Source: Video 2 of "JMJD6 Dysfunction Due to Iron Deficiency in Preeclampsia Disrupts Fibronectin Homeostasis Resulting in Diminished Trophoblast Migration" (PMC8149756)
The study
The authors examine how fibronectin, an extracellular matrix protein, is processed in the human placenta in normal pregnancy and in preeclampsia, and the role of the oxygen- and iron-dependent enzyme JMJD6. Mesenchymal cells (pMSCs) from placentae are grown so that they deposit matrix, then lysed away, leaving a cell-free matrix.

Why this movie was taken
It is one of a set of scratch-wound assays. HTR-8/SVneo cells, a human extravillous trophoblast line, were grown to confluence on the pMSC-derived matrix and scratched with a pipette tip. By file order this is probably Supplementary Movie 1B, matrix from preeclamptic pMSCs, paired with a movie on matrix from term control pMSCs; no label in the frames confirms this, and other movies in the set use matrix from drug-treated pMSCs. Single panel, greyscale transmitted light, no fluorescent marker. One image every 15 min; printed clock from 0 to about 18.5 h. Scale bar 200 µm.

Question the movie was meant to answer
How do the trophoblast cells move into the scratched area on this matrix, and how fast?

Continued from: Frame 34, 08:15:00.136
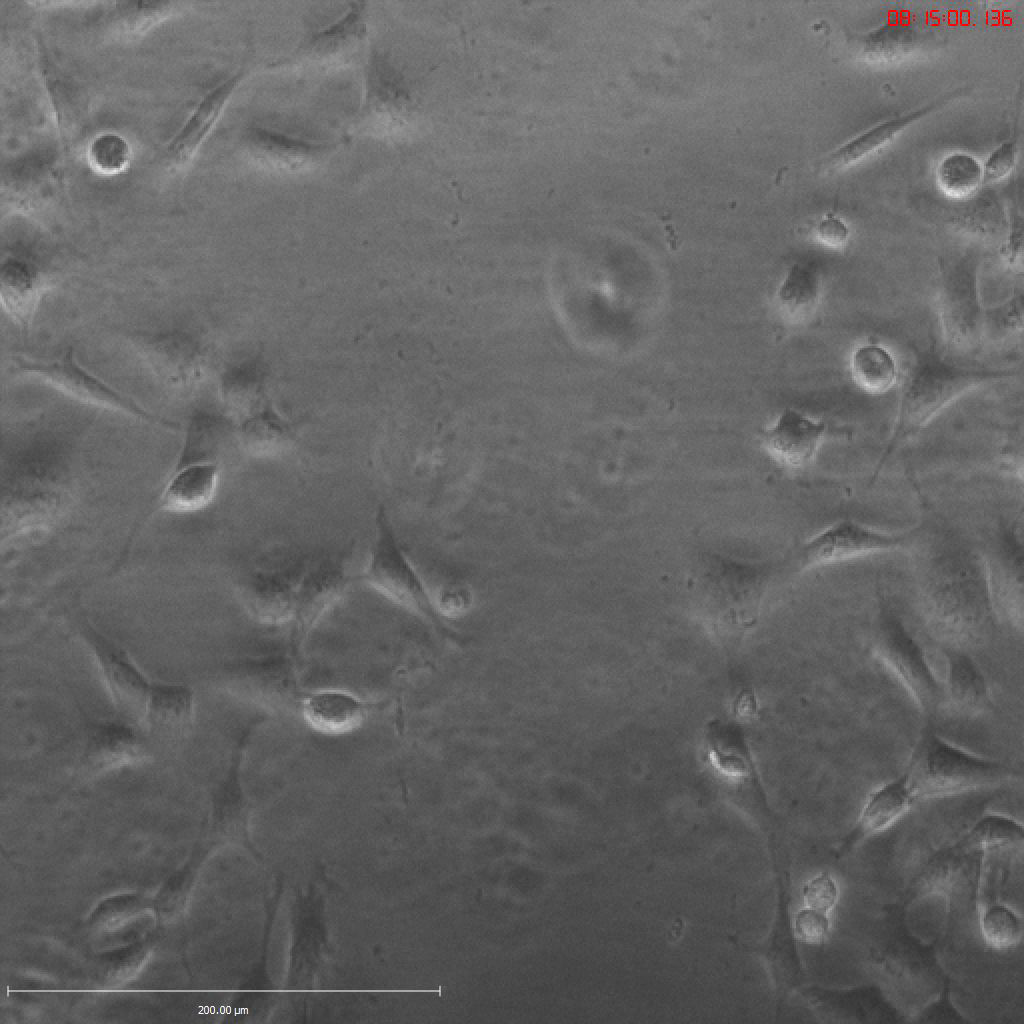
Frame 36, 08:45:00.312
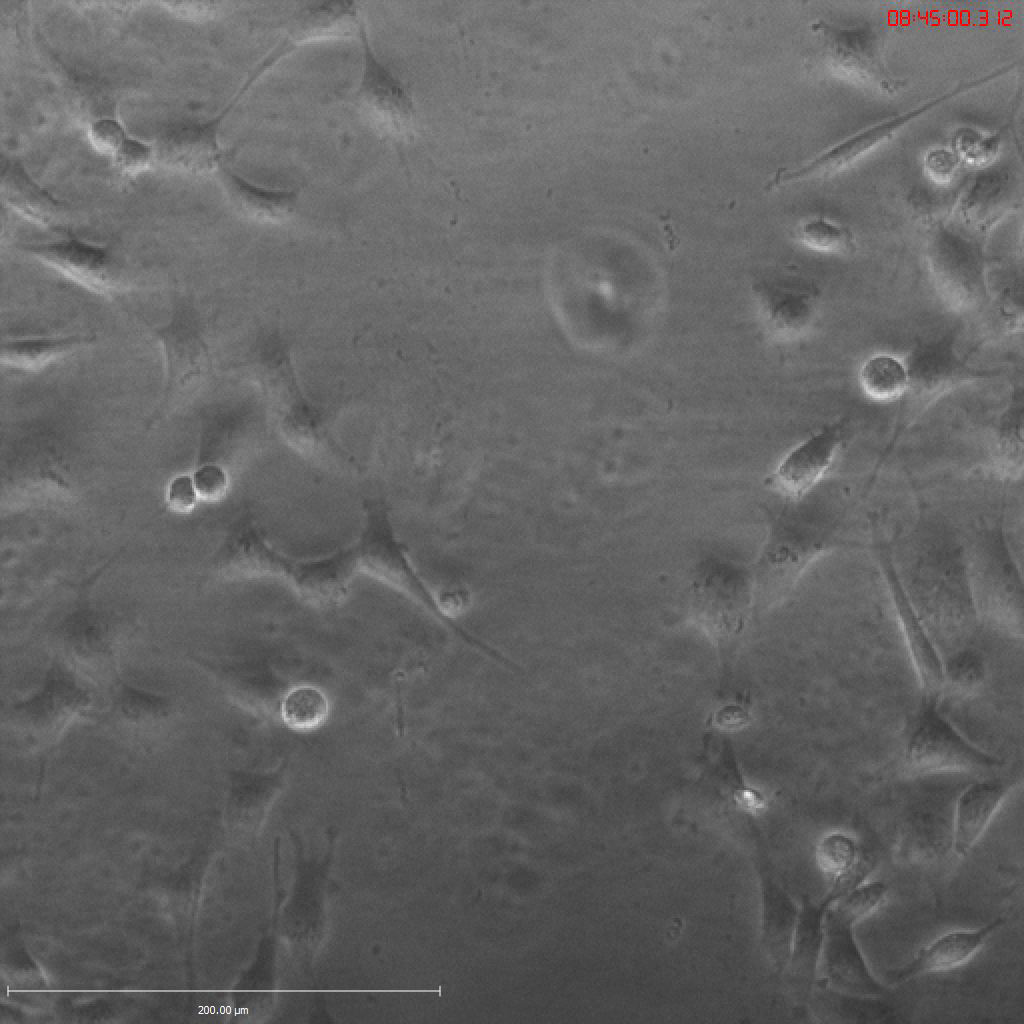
Trophoblasts on both margins are completing divisions while the leading cell reaches into the gap without moving its body. Of the suspected mitotic cells, the one behind the faster margin's upper edge is two daughters by 8:30, and one opposite divides by 8:45; its neighbour is still a single sphere. A tapered cell on the faster margin rounds by 8:30 and is two touching daughters by 8:45. The leader's compact partner also becomes spherical, probably entering mitosis. The smaller doubtful cell opposite re-spreads without dividing, favouring transient loss of adhesion.

The leader's process lengthens about 30 µm in two steady steps, probably by actin-driven protrusion with adhesion at its tip. Two followers stay joined to it by concave edges, suggesting shared tension that may hold its body back. Opposite, an upper spindle also extends about 25 µm.

The crescent-shaped body condenses into a small refractile piece and shifts about 20 µm along the adjoining cell. This argues against spreading and suggests a dying cell or debris being carried.

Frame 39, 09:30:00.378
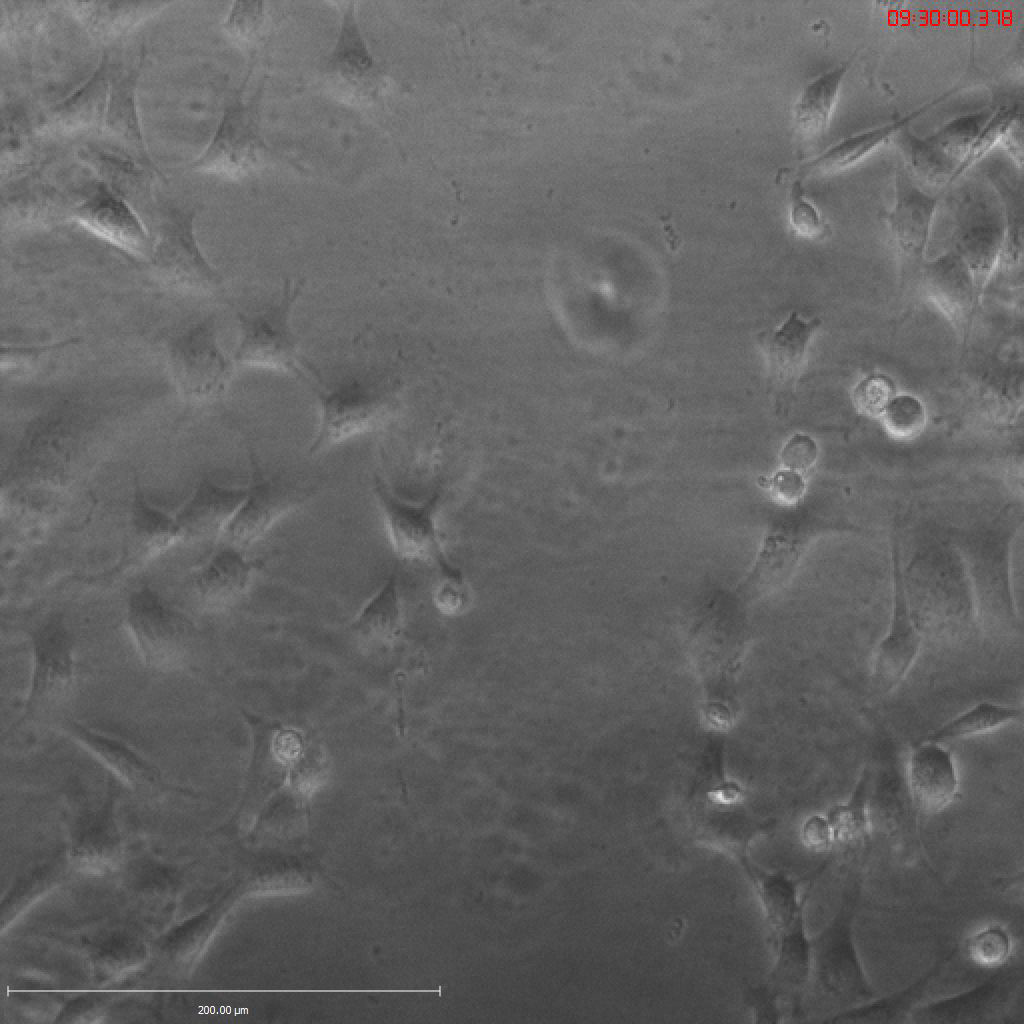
The leading trophoblast abandons its extension once its followers leave, so reach into the gap is not held. By 9:00 the concave chain behind it has broken: the rear follower draws back toward freshly flattened daughters, and the other shifts beneath the leader. The long process is still out then, but by 9:15 it has shortened by about 50 µm to the isolated round body, while the cell body moves only some 15 µm. Loss of tip adhesion or of front-back polarity could explain this; rear tension alone now seems insufficient. Higher on that margin, another cell advances roughly 25 µm, still linked by a thin strand.

Mitosis continues. The leader's former partner divides by 9:15, and one daughter is spreading by 9:30 while its sister stays round. Opposite, the remaining sphere divides by 9:00, yet its daughters are still rounded half an hour later. A teardrop cell below it rounds and divides by 9:30, and a spindle lower down becomes spherical, probably entering mitosis.

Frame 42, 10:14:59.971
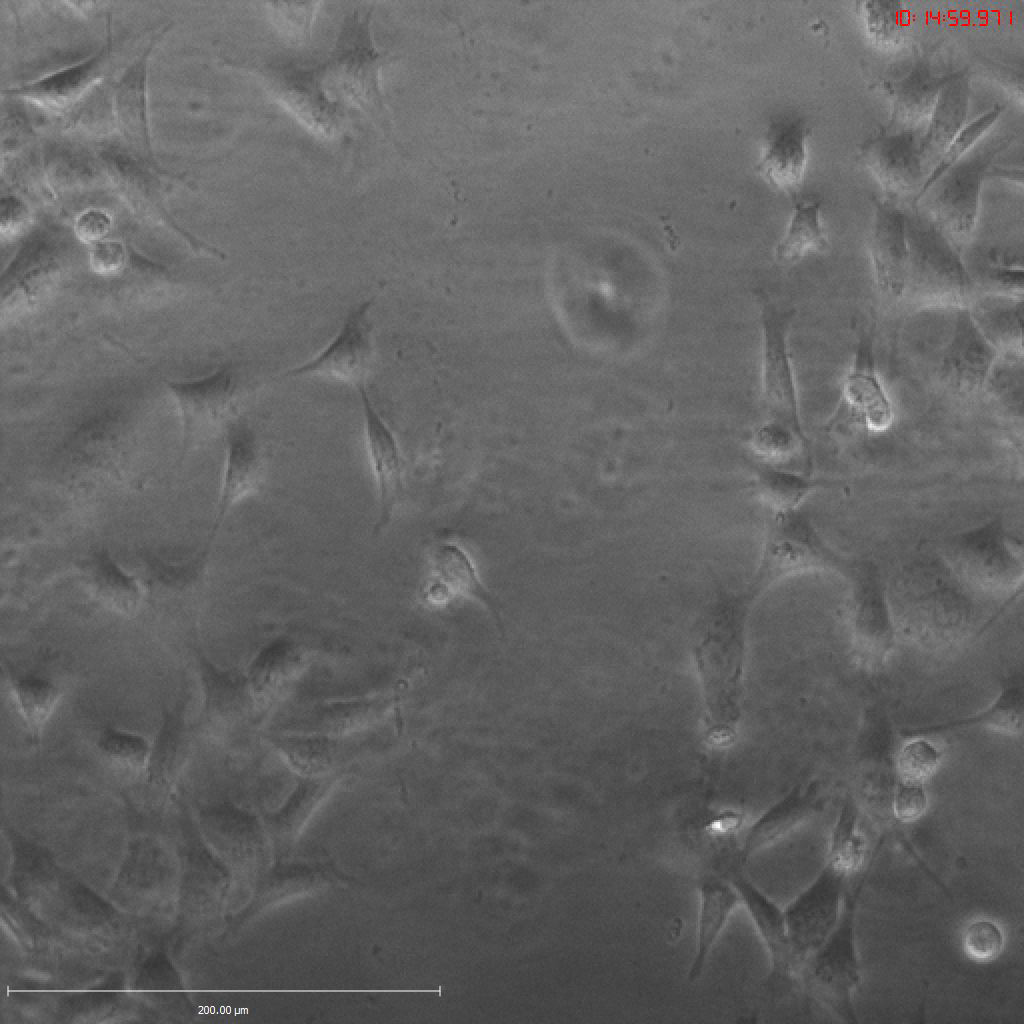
The leading trophoblast resumes its advance alone. Its former follower travels about 45 µm along the gap to the lower cluster, while the leader's body moves nearly 30 µm to draw level with the round body, which it touches from 9:30. The leader is compact by 10:15, with a thin process reaching beyond. Rear attachment is therefore not needed for traction, though compaction could also precede mitosis. Above, a concave-edged arch of linked cells stretches: its middle cell moves about 35 µm inward and its front cell narrows into a spindle, probably under shared actomyosin tension.

Division continues behind both fronts. A cell behind the faster margin rounds by 9:45 and is two daughters by 10:15; one opposite divides by 10:00, while a lower sphere stays single. The teardrop's daughters spread by 10:00, but the pair that divided by 9:00 remains compact, only now sending out processes, so re-adhesion times differ widely on one matrix.

The small refractile piece shifts again beside its neighbour, supporting passive transport.

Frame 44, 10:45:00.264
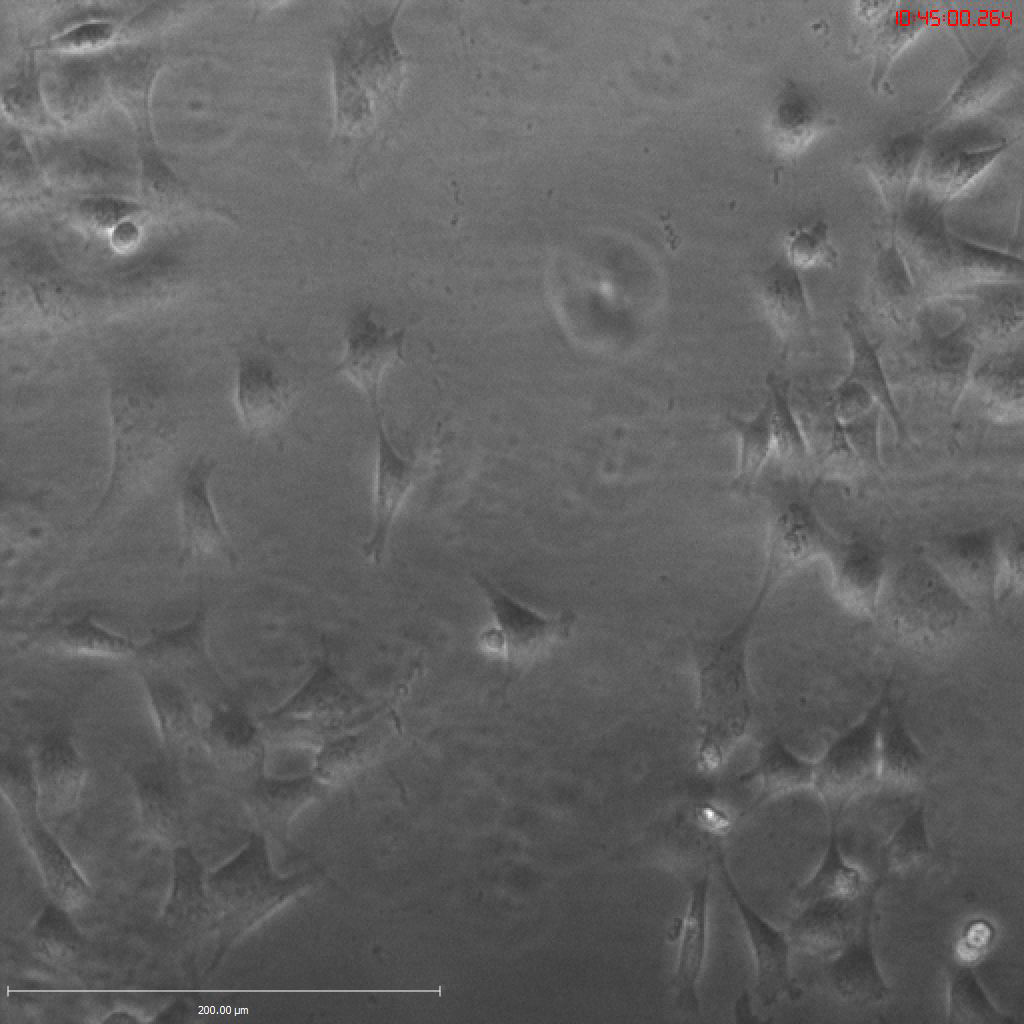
The leading trophoblast makes its clearest advance yet, and its compaction proves not to be mitosis. It is nearly spherical at 10:30 but flattens by 10:45 as a single triangular cell, its body almost 40 µm farther on, obliquely into the gap. Rapid adhesion turnover and rear contraction, then renewed protrusion, probably explain this. The small round body travels about 35 µm with it, apparently stuck to its surface. The closest distance between fronts falls from roughly 90 to under 60 µm, through one cell rather than a sheet.

Behind it, the arch breaks: one cell moves inward about 25 µm while its neighbour falls back. Opposite, a long spindle shortens into a compact cell, then begins to flatten.

The lower sphere divides by 10:30, after about an hour rounded. The daughters above it have spread by 10:45, and the slow pair is finally flattening, one as a long spindle. Behind the faster margin, one sister flattens before the other.

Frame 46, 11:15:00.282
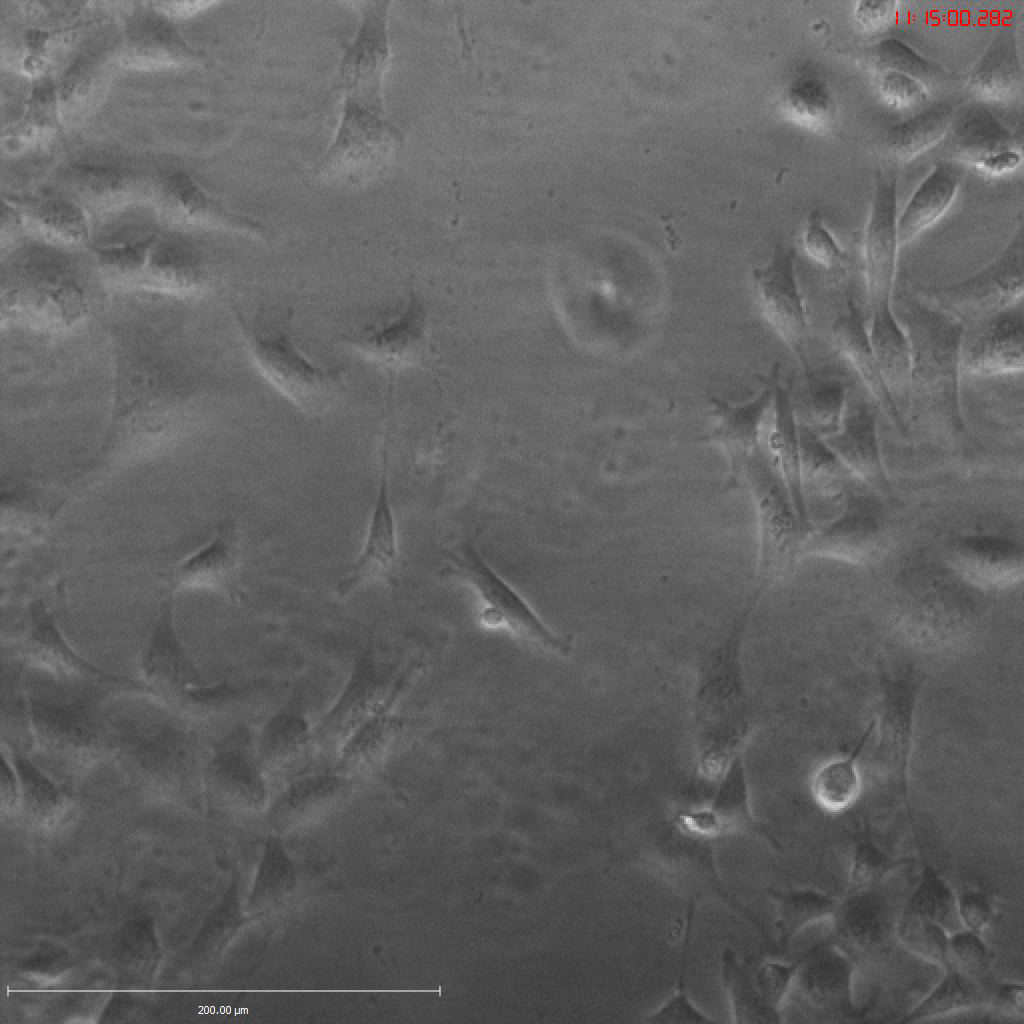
The leading trophoblast stalls after its surge: by 11:15 it has thinned into a spindle about 70 µm long, but the extra length lies mostly behind, and its front tip stays put. The fronts remain roughly 60 µm apart. Traction at both ends without one dominant protrusion could explain this. Behind it, another cell moves about 20 µm along the gap while a thin strand to its neighbour stretches to some 50 µm, so their contact survives considerable tension.

On the slower margin, the concave-edged chain breaks up. Its middle cell draws in at 11:00 and is spherical by 11:15, probably entering mitosis and still attached by one thin line, probably a retraction fibre holding its former adhesion. A chain partner moves about 25 µm inward, while a cell higher up elongates along the margin, adding nothing to closure.

Behind the faster margin, the delayed sister flattens by 11:00 and lies beside the other by 11:15. The pair lower opposite, still round at 11:00, has apparently spread into a crowded cluster.

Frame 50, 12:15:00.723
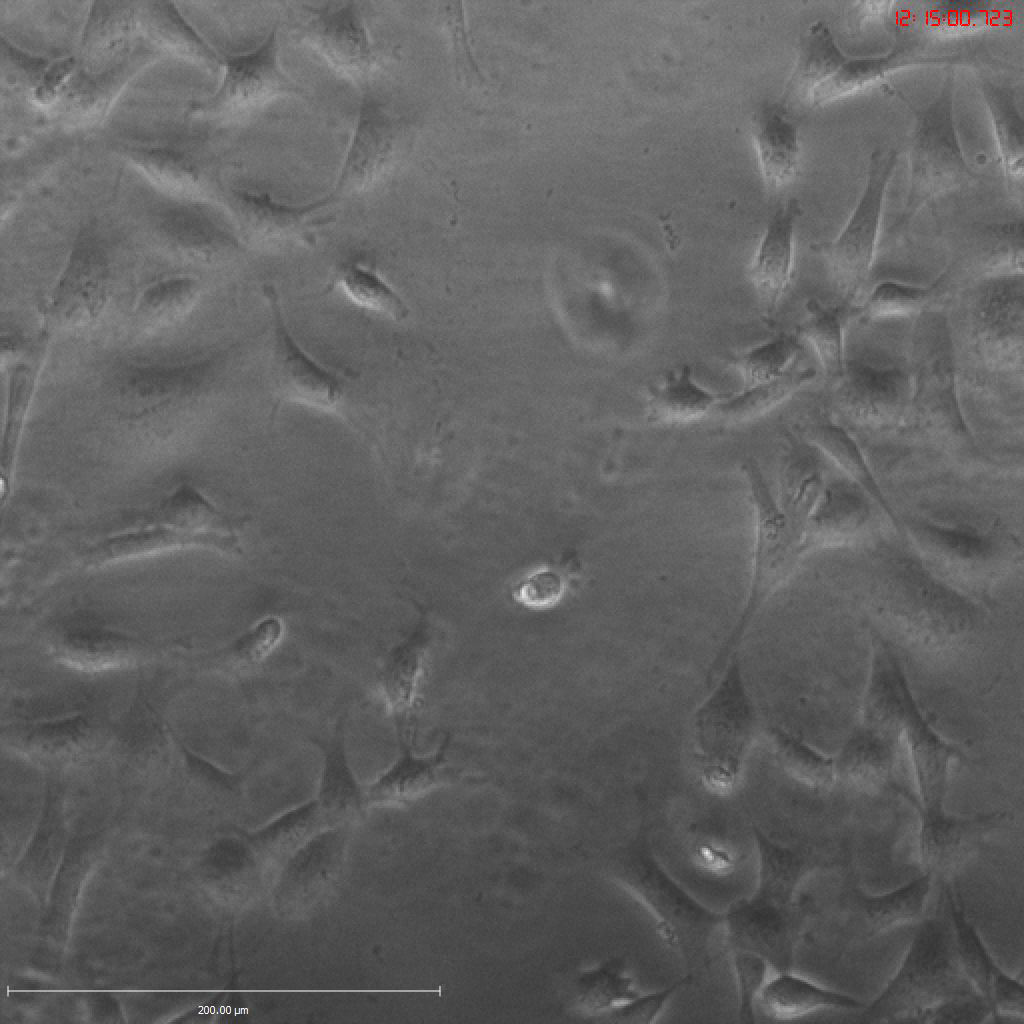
Contractility now dominates over protrusion in the leading trophoblast: the stalled spindle withdraws its front tip by 11:30 and collapses into a compact cell near its other end. The closest distance between fronts therefore reopens from about 60 to more than 110 µm in one interval. The cell then shifts about 30 µm back into the gap by 12:00 while still rounded, so traction without a broad lamellipodium, or loose attachment, is likelier than spreading migration. No daughters have resolved, leaving mitosis open. By 12:15 the fronts are roughly 80 µm apart.

Behind it, the cell on the stretched strand loses that link by 11:45 and retreats about 70 µm toward its own margin, perhaps drawn by its remaining grip once tension is released. Two neighbours become teardrops at 11:45, then flatten together by 12:15 without visible division, so compaction again accompanies relocation.

Opposite, the suspected mitotic sphere is two daughters by 11:30, and they are flattening by 11:45. Higher up, one cell pushes about 25 µm inward and others line up behind it, forming a new finger. Gains on one side are thus offset by retreat on the other.

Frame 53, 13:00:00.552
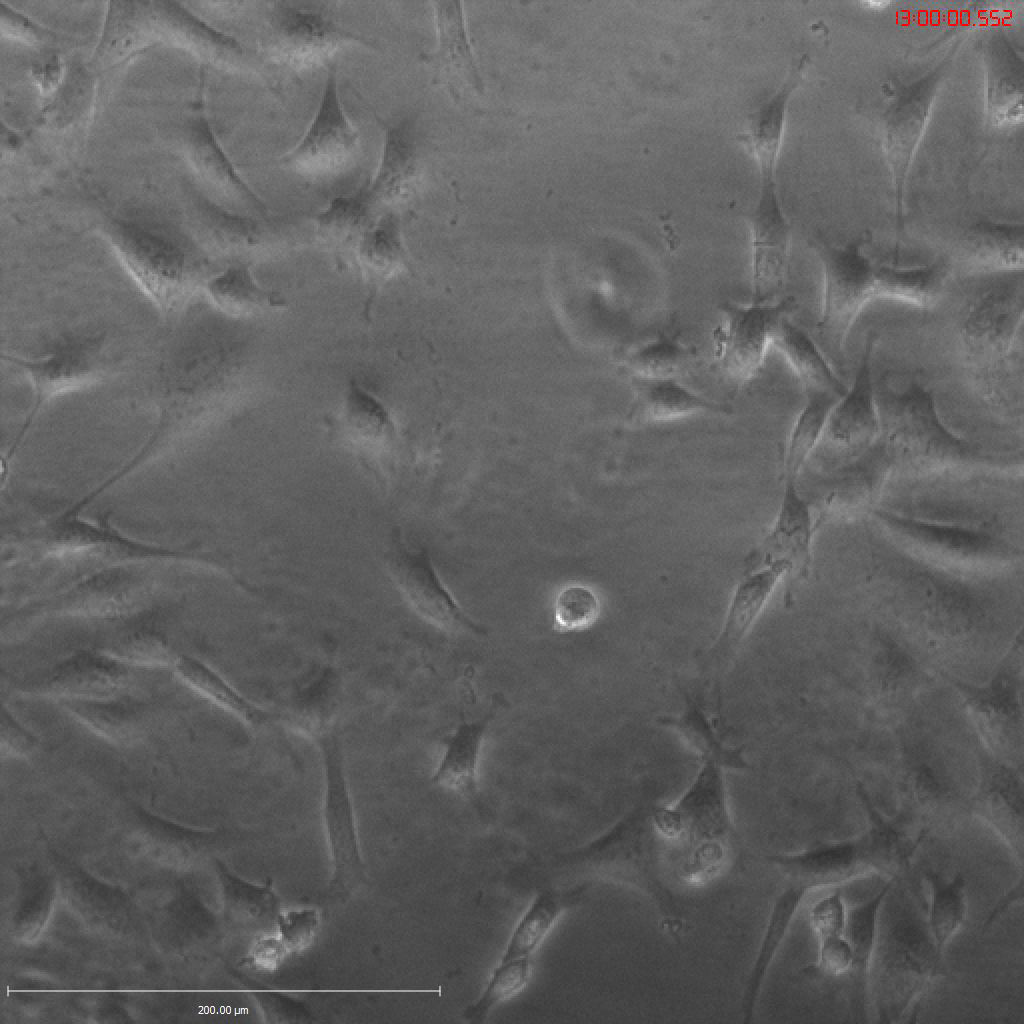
The trophoblasts gain ground through followers rather than the old leader, which stays out of spreading migration. That leader briefly becomes angular at 12:30, then is spherical from 12:45, about 15 µm farther along the gap, with no daughters. Delayed mitosis or poor adhesion both remain possible. Behind it, separate cells leave their neighbours and move inward by some 25-30 µm, while one slides nearly 40 µm mostly along the gap and stretches into a spindle. Higher up, a detached cell is drawn back among its edge neighbours.

Opposite, the new finger breaks: its second cell catches the tip cell, but the tip barely gains and cells behind align along the margin. Lower down, a cell group advances about 40 µm.

Spheres on both margins at 12:30-12:45 become touching pairs by 13:00, so division continues.

The refractile piece now lies within the outline of the cell beside it, near another rounded body. The cell may be engulfing it, or simply overlapping it; transmitted light cannot distinguish these.

